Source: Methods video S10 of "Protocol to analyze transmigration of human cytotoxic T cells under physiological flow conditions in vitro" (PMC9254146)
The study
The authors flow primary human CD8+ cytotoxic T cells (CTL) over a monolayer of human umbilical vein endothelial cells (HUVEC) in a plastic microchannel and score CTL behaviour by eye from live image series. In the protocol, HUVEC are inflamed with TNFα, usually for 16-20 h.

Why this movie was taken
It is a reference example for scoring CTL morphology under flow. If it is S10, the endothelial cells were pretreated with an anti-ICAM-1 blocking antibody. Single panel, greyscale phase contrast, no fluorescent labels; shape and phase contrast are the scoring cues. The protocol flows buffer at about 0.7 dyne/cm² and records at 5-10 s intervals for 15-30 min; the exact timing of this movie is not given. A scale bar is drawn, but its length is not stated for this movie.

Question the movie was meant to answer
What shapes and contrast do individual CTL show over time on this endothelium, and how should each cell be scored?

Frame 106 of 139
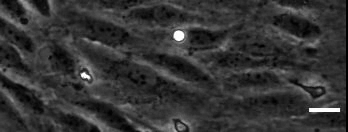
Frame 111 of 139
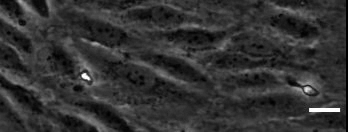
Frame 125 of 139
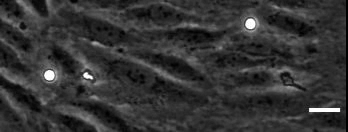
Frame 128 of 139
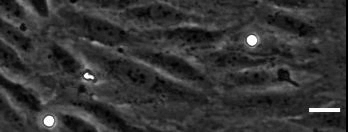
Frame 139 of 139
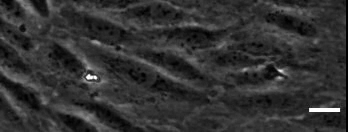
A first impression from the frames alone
Dark, rimless front with a narrow tail between bright patches: possible start of diapedesis, cut off by the end of the movie. Seen: the head loses its grey centre, becomes uniformly dark and does not turn grey again. Its leading edge then blends into the endothelial body, while bright patches flank the shortening tail. Known: a CTL beneath endothelium flattens, turns phase-dark and loses its halo. Inference: the front may be entering while the rear stays above. Against this, the same cell darkened reversibly before, and a one-sided bright patch lay at this border around frames 79-83 before the cell crawled off. ICAM-1 blockade, if present, would make an entry informative.

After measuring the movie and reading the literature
T cell darkens and may start crossing
In the last eight distinct images of a movie said to contain no crossing events, one T cell turns as dark as crossing cells do, but the same cell had once turned that dark and recovered, and the clip ends before anyone can tell whether it went under the vessel-lining cells.

No test available here can show whether part of this cell lies under the endothelium, and one control went against the strongest reading.

T cells crossing a vessel wall in culture are scored by an optical rule: bright above the endothelium, evenly dark below. The source protocol warns that cells can flatten and darken without crossing. It offers this movie, with ICAM-1 blocked, as an example in which 'none of the cells in this video have actually transmigrated'.

The ending of the distant cell is real but short. Frames 127-139 hold eight distinct images. The grey outlined head fills in, slides onto the dark endothelial body, and leaves a shortening tail between bright patches. In 7 of these 8 images the darkest part of the head is 0.17-0.28 of background; in 34 earlier images (68-125) it never falls below 0.36. Leading-side brightness drops from 1.56 to 1.12-1.24 of background.

In reference clips, one cell each, 19 of 20 images of the two true crossers are at or below 0.34, and 0 of 8 of the authors' false positive are. By duration and darkness the target resembles the crossers. Display scaling differs between clips, so the comparison is rough.

Against entry: at frame 10 the same cell, at the same border, reached 0.24, then was bright again by 15-17. A second cell was 0.35 at 87, with bright patches, and was pale by 104-106. A grey spot returns in the target's head at 137-139, so 'does not turn grey again' fails. Much of its outline remains haloed, more than in the paracellular crosser. A flat centre and a bright patch also occur in apical frames. What remains distinctive is that the strong darkening lasts seven images rather than one and the leading halo fades.

I put apical flattening at about 50% and partial entry at about 45%. Seen: a contrast change in one cell. Untested: entry, a junction at that spot, and any effect of ICAM-1 blockade. Later images, or z-stacks with a junction marker, would decide it.

All three figures were opened; none shows this ending. The nearest known work is the source protocol. Passing under a neighbour's edge is established for neutrophils (PMC8437435), and diapedesis sites on ICAM-1-deficient endothelium have been mapped for neutrophils (PMC10503216). What is left is one unresolved, truncated ending, useful mainly as a caution about the last frames of this reference clip.

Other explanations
Focus, display or codec artefact (under 5%). For: repeated frames, clipped display. Against: nearby endothelium keeps its contrast through 127-139 and the change spans 8 distinct images.
Overlap with a dark endothelial body plus border relief (a contributor to apical flattening). For: the head slides onto the cell body; a one-sided bright patch sat at this border at 77-84 while the cell was apical. Against: the ground it covers was not darker than background earlier (48-50 and 57-71 at 111-120, background about 45), so overlap alone would not give 0.2. Not tested with another apical cell on the same spot.
Probing protrusion later withdrawn (within partial entry, perhaps 10-15%). For: T cell protrusions through a brain endothelial monolayer are shown by electron microscopy (PMC8121105). Against: not resolvable here.

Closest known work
PMC9254146 (source, opened): nearest. Same contrast rule, same warning, same movie; differs only in not discussing this cell's ending and in calling the whole clip negative.
PMC8437435 (opened, passages): neutrophils reach a junction, may turn, and pass underneath a neighbour's protruding edge; same geometry as proposed, different leukocyte, 3D fluorescence, no ICAM-1 block.
PMC10503216 (opened, passages): neutrophils white and round above, black and spread below; diapedesis sites mapped on ICAM1-knockout endothelium. So crossing without ICAM-1 is not new for neutrophils.
PMC8121105 (opened, passages): T cell protrusion through endothelium by electron microscopy.
PMC6460670 (opened, passages): T cell behaviours scored as detachment, probing, crawling, diapedesis.
Schoppmeyer et al. 2022 (companion) did not appear in three searches and was not read.
Left as new: only the unresolved ending of one cell.

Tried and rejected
First tracker followed an endothelial nucleus.
Halo-sector count: target end 7-9/12, mmc4 4-10/12, apical frames with good masks 9-12/12; overlaps, not decisive.
Flat centre (centre-minus-rim near 0): also in apical frame 70 (+0.03) and in second-CTL frames 87, 94, 96, 98, 103 (-0.11 to +0.06, several from partial masks); not decisive.
Absolute darkness as proof: rejected, frame 10 of the same cell reached 0.24 and recovered.
Bright patch as proof: rejected, present beside clearly apical cells.
Spread area: end masks 101-134 px at 128-139 lie within or close to apical good masks 80-160 px.
mmc5 is a tubing video.

